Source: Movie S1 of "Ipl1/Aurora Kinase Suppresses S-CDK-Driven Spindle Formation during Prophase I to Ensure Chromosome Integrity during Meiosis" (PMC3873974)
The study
The authors use budding yeast (SK1 background) to ask how the Aurora kinase Ipl1 affects the coordination of chromosome restructuring, spindle formation and cell cycle progression in meiosis. They compare wild-type cells with cells depleted of Ipl1 during meiosis.

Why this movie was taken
It is the wild-type example, to be compared with an Ipl1-depleted cell. A live meiotic cell is filmed in a microfluidics chamber at 30°C; images are maximum intensity projections. Zip1-GFP marks the synaptonemal complex (SC). Cnm67-mCherry marks the spindle pole bodies (SPBs). Pds1-tdTomato (securin) gives confluent staining, and its loss is used to mark anaphase I onset. Layout: top left, W=594 (apparently both red markers, grey); top right, W=523 (apparently Zip1-GFP, grey); bottom left, dark apart from the scale bar; bottom right, merge (red markers in magenta, Zip1-GFP in green). 61 frames over 3 h by the printed clock, about 3 min apart. Scale bar 2 µm.

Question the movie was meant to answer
In a wild-type cell, how do the Zip1, SPB and Pds1 signals change over time, and how are the changes timed relative to one another?

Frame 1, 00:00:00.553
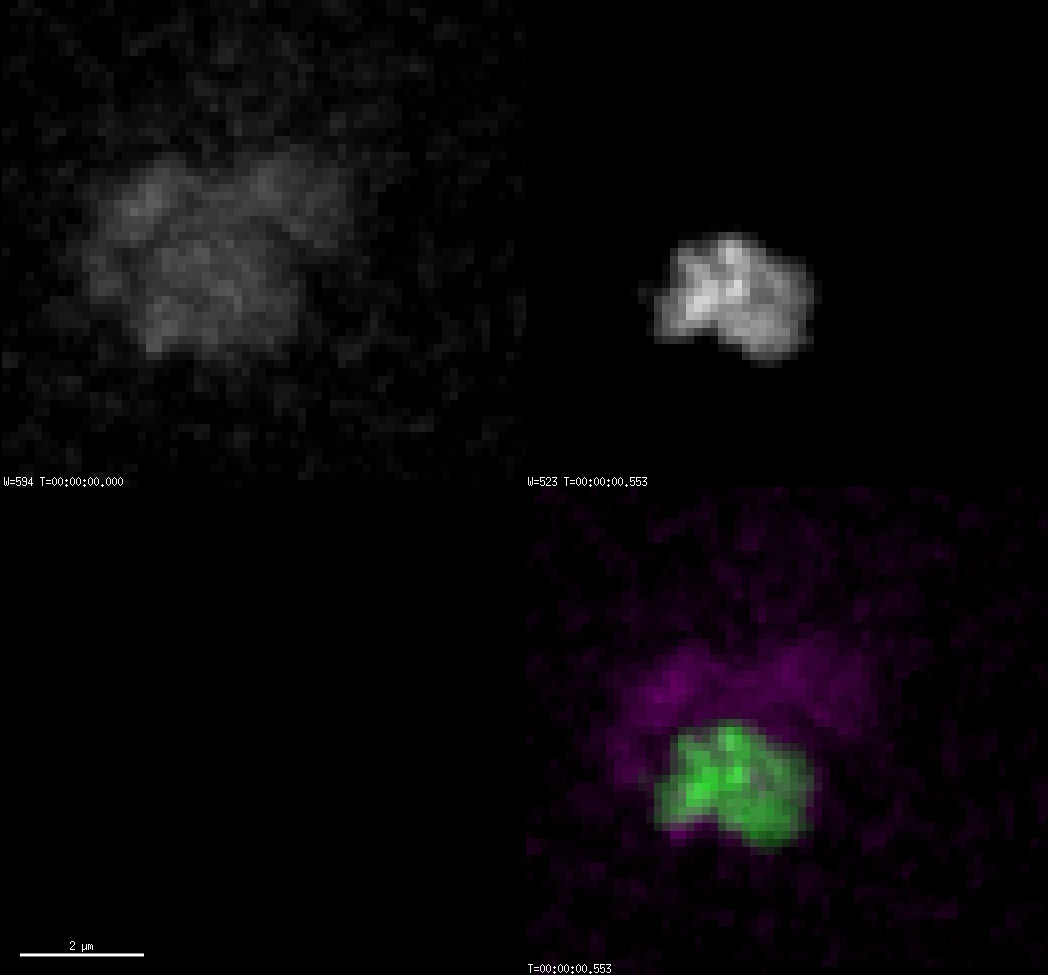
This is a diploid yeast nucleus in meiotic prophase I, most likely at or near pachytene, when homologous chromosomes are held together along their lengths by the SC. Zip1, the SC's central-region protein, fills a compact nuclear mass about 2.5 µm across, with brighter patches and short strands that fit synapsed chromosomes overlapping in projection.

From other work, SPBs embedded in the nuclear envelope are already duplicated by this stage but stay side by side. Ndt80 and polo kinase (Cdc5) then drive pachytene exit: the SC comes apart, and CDK activity lets the SPBs separate and build a bipolar spindle. Securin (Pds1) restrains separase until APC/C destroys it, freeing separase to cleave arm cohesin and start anaphase I. The experiment asks whether Ipl1 keeps these steps in order, so this wild-type cell sets the normal timing.

Here no separated SPB pair, and so no sign of a bipolar spindle, can be seen. A slightly brighter spot at the nuclear edge may be the unseparated SPBs, but it is barely above background. The weak, diffuse red signal over the nucleus could be low Pds1; similar haze outside the Zip1 mass is probably cytoplasmic signal or autofluorescence, so securin level cannot yet be judged.

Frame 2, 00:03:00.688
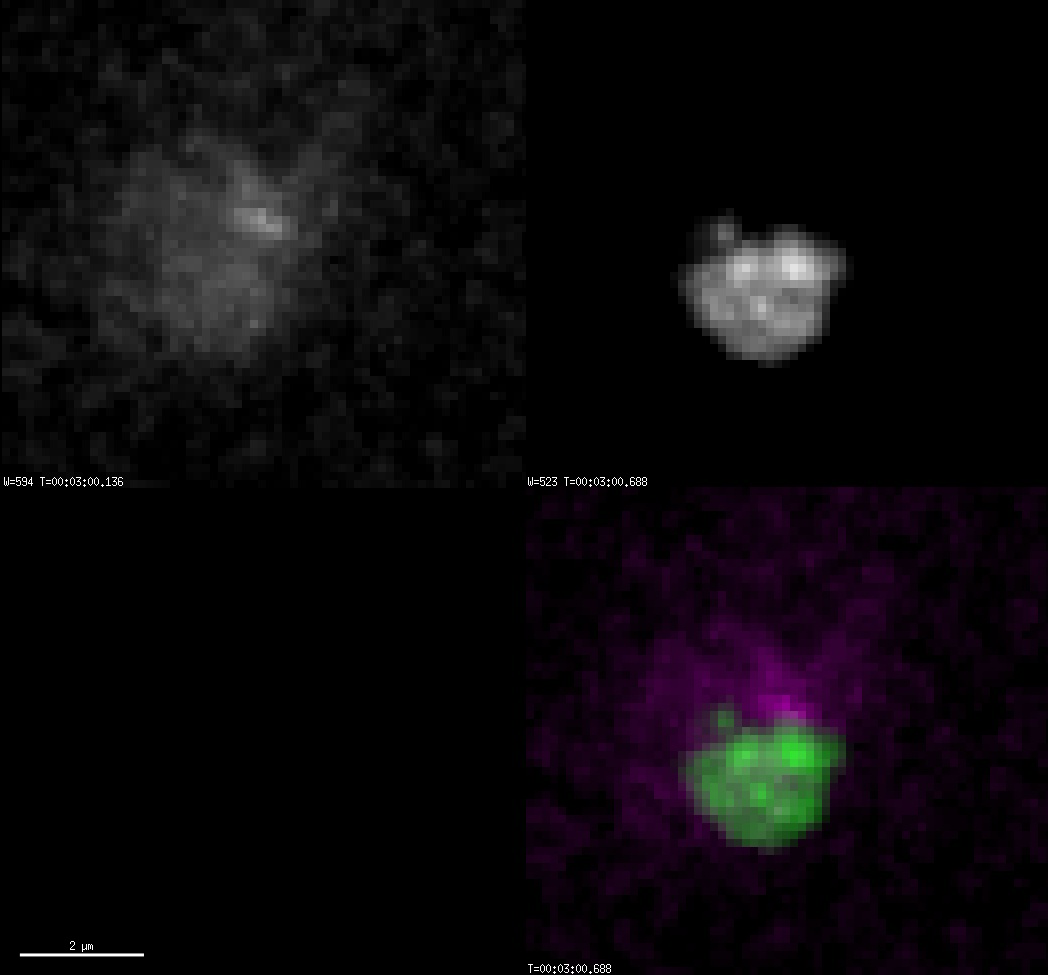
The nucleus is still in prophase with its SC intact: Zip1 fills a mass of about the same size and brightness, so SC disassembly has not visibly begun. The mass has changed shape within three minutes, from lobed to rounder, its bright patches have shifted, and a small Zip1-positive piece now projects from its edge. This fits the rapid prophase movements known from other work, in which cytoplasmic actin pulls on telomeres through nuclear-envelope proteins such as Mps3 and Csm4; the projection may be a synapsed chromosome end pulled outward.

A Cnm67 focus now stands out at the nuclear edge, beside the brightest Zip1 patch. It is a single, slightly elongated body under 1 µm long, probably duplicated SPBs still side by side, though movement during imaging could also stretch it. The fainter spot noted earlier lay elsewhere on the nuclear edge, so its identity as the SPBs is now doubtful. The diffuse red signal remains too weak to show Pds1 accumulating.

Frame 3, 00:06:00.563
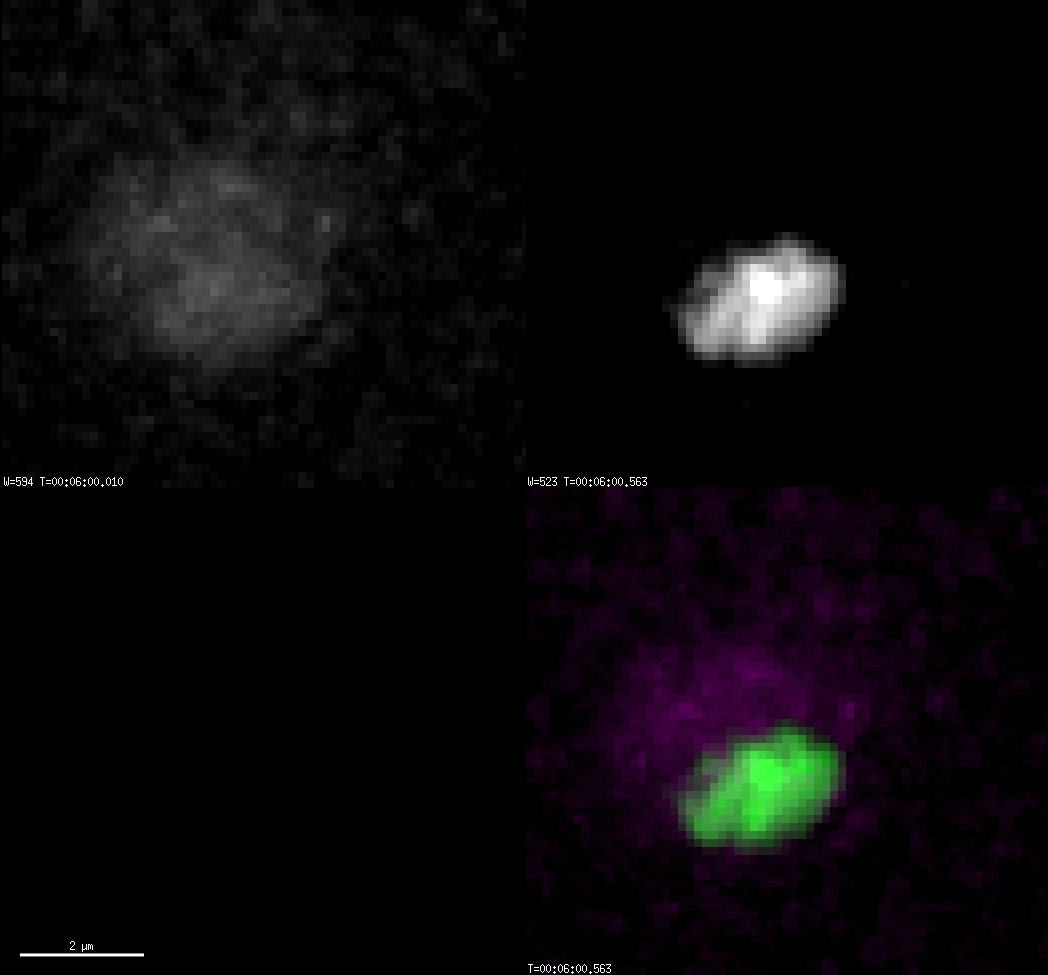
The nucleus remains in prophase with its SC assembled, and its synapsed chromosomes have been rearranged again. Zip1 now fills an oval about 2.6 by 1.7 µm, with thick, roughly parallel strands meeting at one very bright patch, and the small piece that projected from the edge is gone. Chromosomes probably were drawn together and aligned by the same telomere-led movements, so more SCs overlap in projection. That would explain the brighter Zip1 better than new Zip1 loading within three minutes, though display scaling could contribute. Pachytene exit should instead make Zip1 fade and its strands break up, which is not seen.

The clear Cnm67 focus has disappeared, leaving only a faint speck near the nuclear edge. SPBs persist in the nuclear envelope, so they have probably moved out of the imaged depth or blurred; separation cannot be inferred. The diffuse red signal still overlies both nucleus and neighbouring cytoplasm at a similar level, giving no clear sign of Pds1 accumulation.

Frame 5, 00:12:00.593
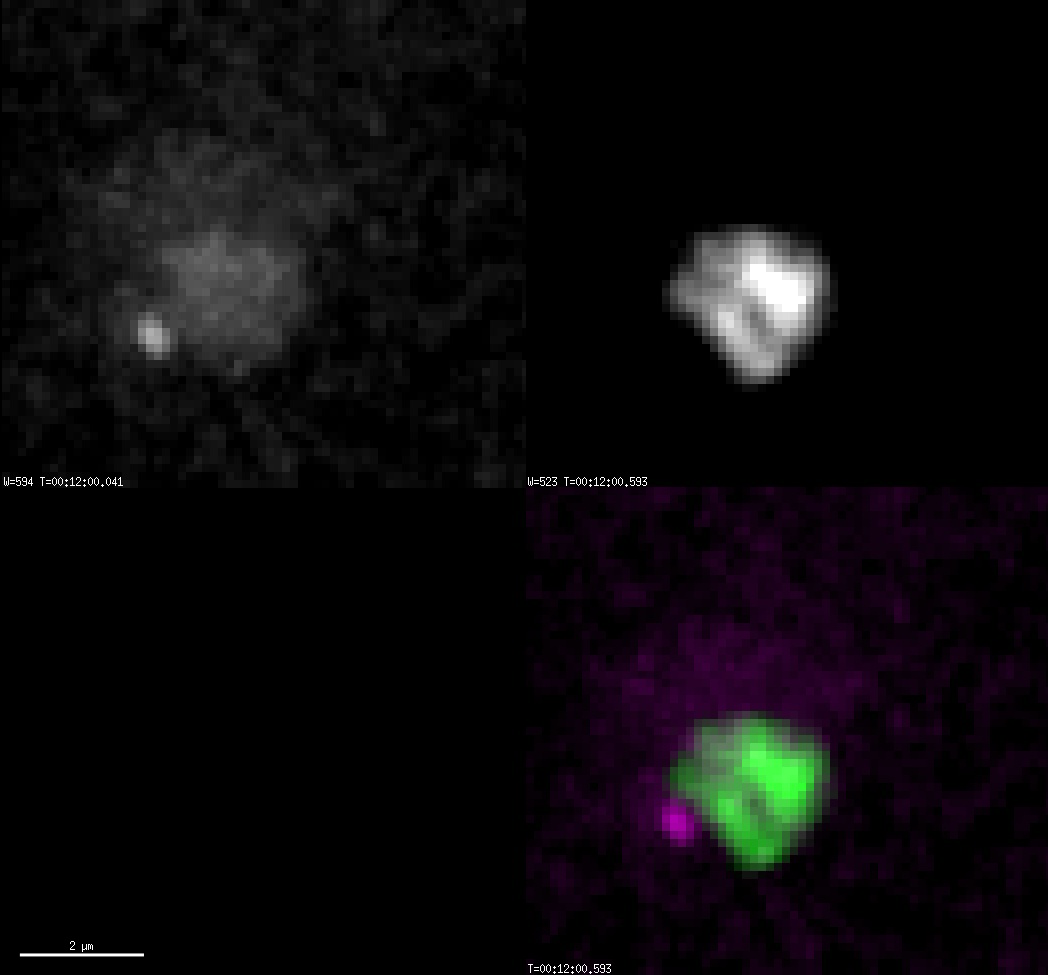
The cell is still holding in prophase I: its SCs remain assembled while chromosomes and nuclear envelope keep moving. Zip1 first gathers into a compact mass with two bright blocks, then spreads into a broader, angular one in which a thick bright bundle and a thinner strand lie side by side across a dim gap. Zip1 stays bright and the strands continuous, so this fits SCs being turned and spread apart by telomere-led movement rather than disassembling.

The Cnm67 focus returns, supporting the view that it had only gone out of depth or blurred. It lies faintly at one edge of the Zip1 mass at 9 min and brightly about 1.8 µm away, just outside the mass, at 12 min. If this is the same body, the SPBs probably moved with a rotating nucleus. They remain one compact focus, with no resolvable bipolar spindle.

Diffuse red signal is now slightly stronger over the nucleus than the cytoplasm, possibly nuclear Pds1, but its match to the Zip1 area leaves GFP bleed-through possible.

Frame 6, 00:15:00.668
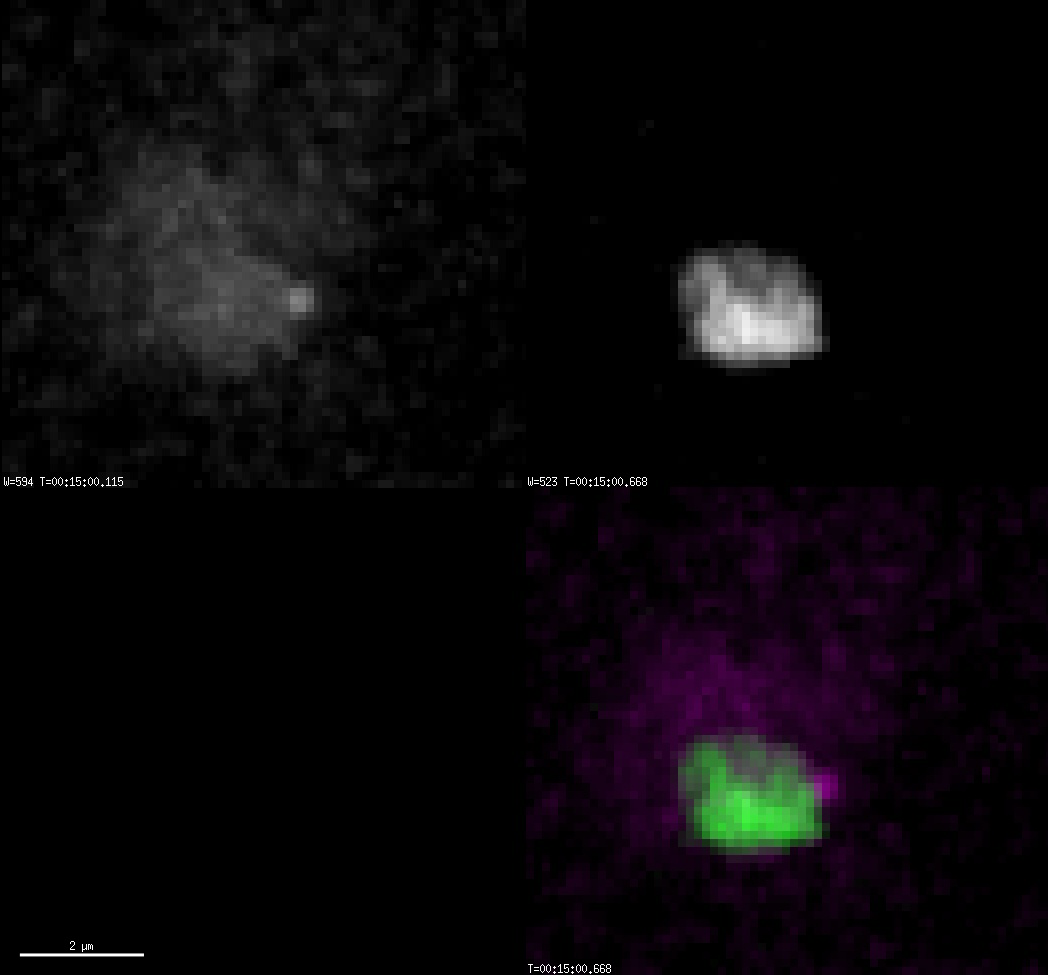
The nucleus remains in prophase I with its SCs assembled, and the chromosomes have been rearranged again. The Zip1 mass has shrunk to about 2.3 by 2 µm in projection, and the two side-by-side strands have given way to a bright bundle along one side with arms rising around a dimmer area. Peak Zip1 is somewhat lower, but the bright bundle persists and the change is within earlier swings, so less SC overlap in projection explains it better than the start of disassembly.

The Cnm67 focus now sits on the opposite side of the Zip1 mass, about 2.4 µm from its last position. If it is the same body, the nuclear envelope has probably turned a long way in three minutes. It is still one compact spot, so no bipolar spindle is evident.

Diffuse red signal over the nucleus is weak and fairly even, without following the brightest Zip1. That makes GFP bleed-through less likely and low nuclear Pds1 somewhat more plausible, with no clear rise.

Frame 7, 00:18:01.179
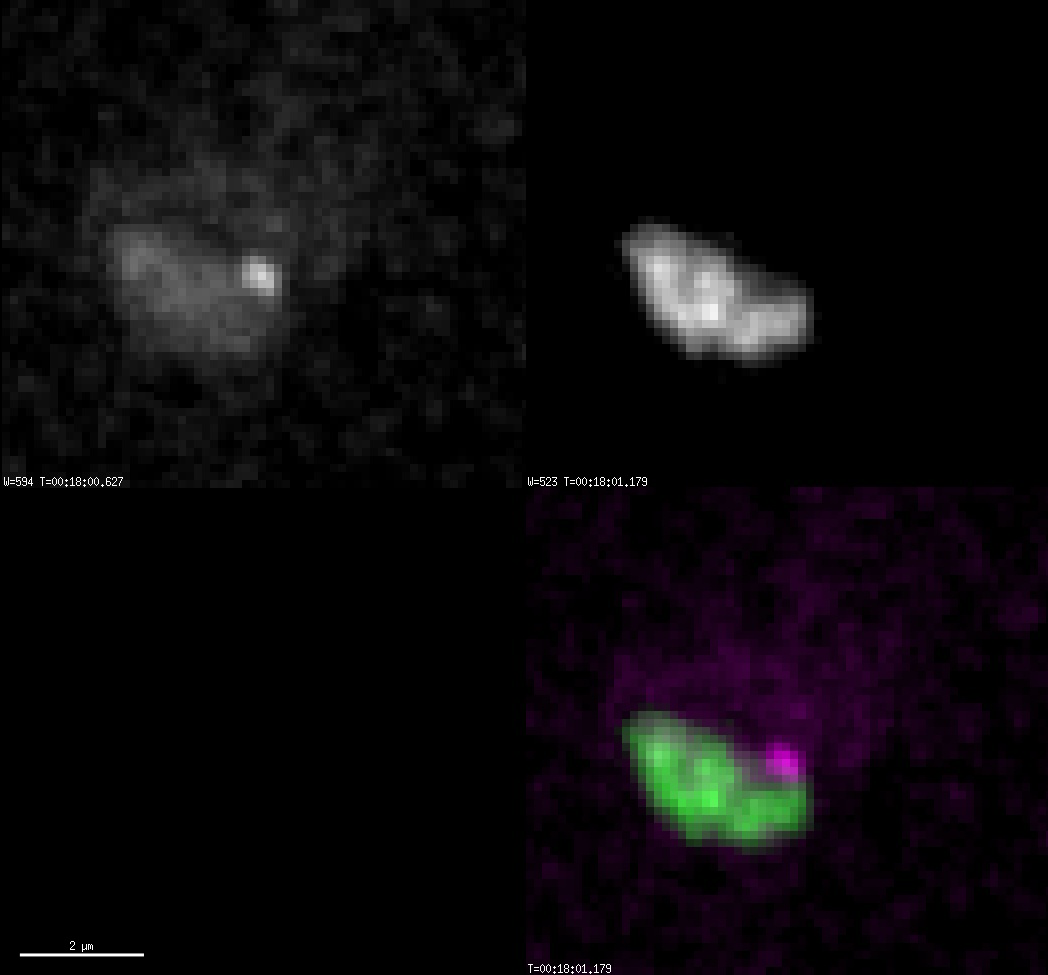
The prophase nucleus is being stretched while its SCs stay assembled. In three minutes the compact Zip1 mass has become a bent body about 3.3 µm long, with several bright strands and patches along it. Diffuse red signal has elongated with it, so the whole nucleus has probably deformed, not just its chromosomes. In other work, actin-driven pulling on telomeres distorts the pachytene nucleus in this way; rotation showing a longer side could add to it. Zip1 is more evenly spread than before but still strong and strand-like, so disassembly is not evident.

The Cnm67 focus is brighter and has moved only about 0.7 µm, to the concave side of the bent nucleus. It is slightly elongated but not resolved into two, consistent with unseparated SPBs and no visible spindle.

The diffuse red signal again matches the Zip1 outline, but its strongest patch is at one end rather than at peak Zip1. Low nuclear Pds1 remains plausible, bleed-through is not excluded, and no sustained rise is clear.

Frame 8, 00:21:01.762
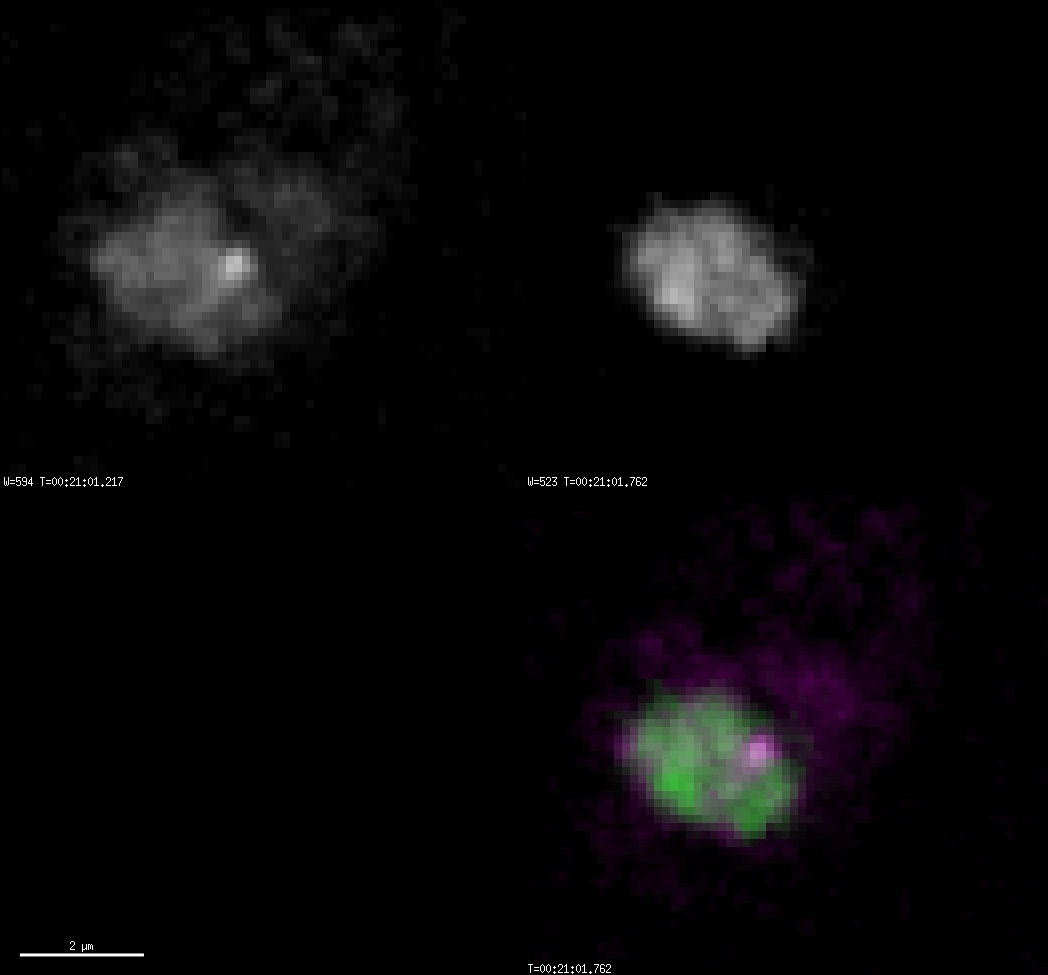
The nucleus has relaxed from its stretched shape and may be starting to lose SC structure, though one frame cannot establish pachytene exit. The bent Zip1 body has rounded into an oval about 2.9 by 2.2 µm, which supports reversible deformation by pulling or rotation. Zip1 is now dimmer and more even, with short, blurred patches and one brighter block replacing most of the clear strands. Spreading of the chromosomes or display scaling could contribute, but early Zip1 release from the SCs is now a real possibility; continued fading would support it.

The diffuse red signal over the nucleus is somewhat stronger against its surroundings while Zip1 is weaker. That argues against GFP bleed-through and makes nuclear Pds1, perhaps beginning to accumulate, more likely.

The Cnm67 focus has shifted only about 0.5 µm and now overlaps the Zip1 mass in projection. It remains one compact spot, so the SPBs have not visibly separated, and any SC loosening is occurring before a resolvable bipolar spindle.

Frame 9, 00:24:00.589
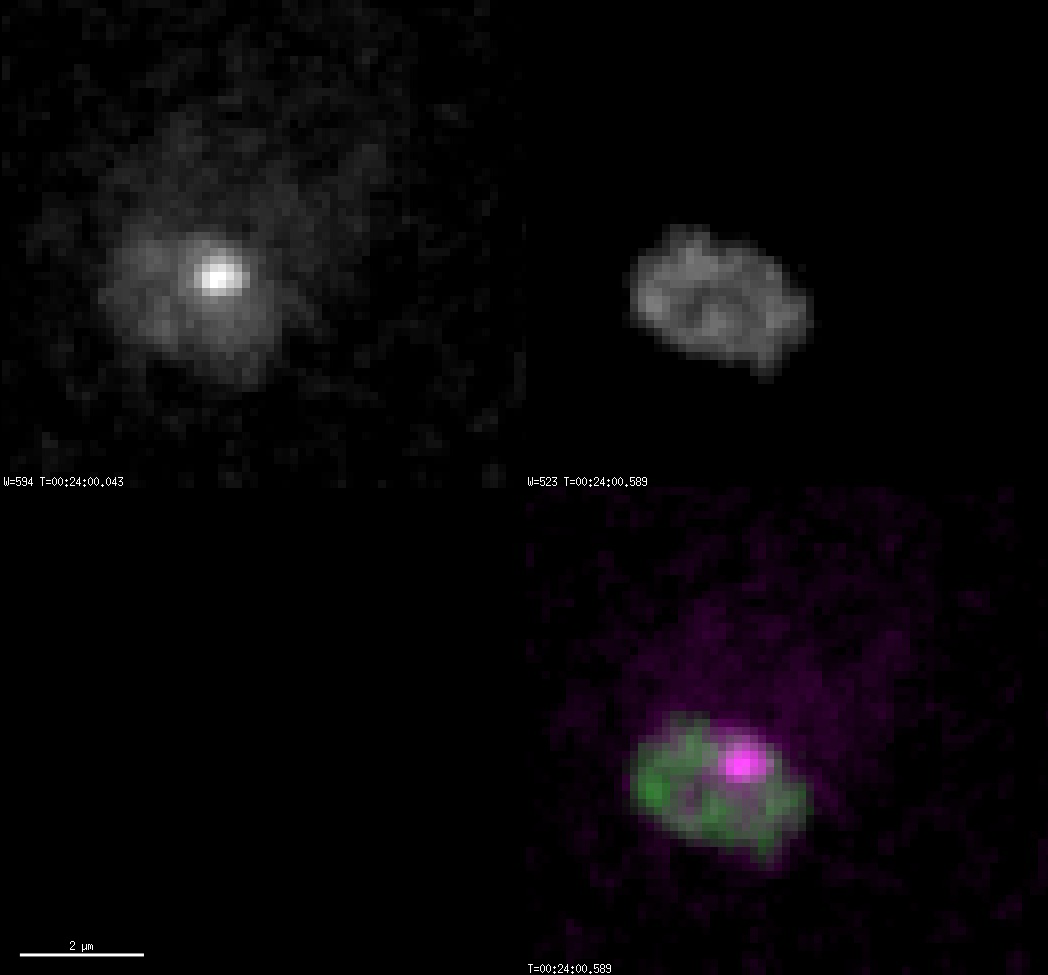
The SCs may be starting to come apart: Zip1 has dimmed for a second interval while its area stays about the same, so spreading of the chromosomes alone no longer explains the loss well. The last bright block is gone, leaving curved, blurred segments around a dimmer interior, with short pieces projecting from the edge. Photobleaching or a focus change could contribute, and the remaining strands show that much Zip1 is still chromosome-bound, so pachytene exit is probable at most.

The Cnm67 focus is much brighter but has moved only about 0.4 µm. Better focus on that side of the nucleus, or the paired SPBs lining up in projection, is more likely than new Cnm67 loading within three minutes. The SPBs still form one compact body, so Zip1 is fading before any visible SPB separation.

Diffuse nuclear red signal slips a little from 21 min but stays at or above its highest levels of the first 15 min, even though Zip1 has dimmed by about half since then. A modest build-up of nuclear Pds1 as the SCs loosen therefore remains likely, and GFP bleed-through cannot account for it.

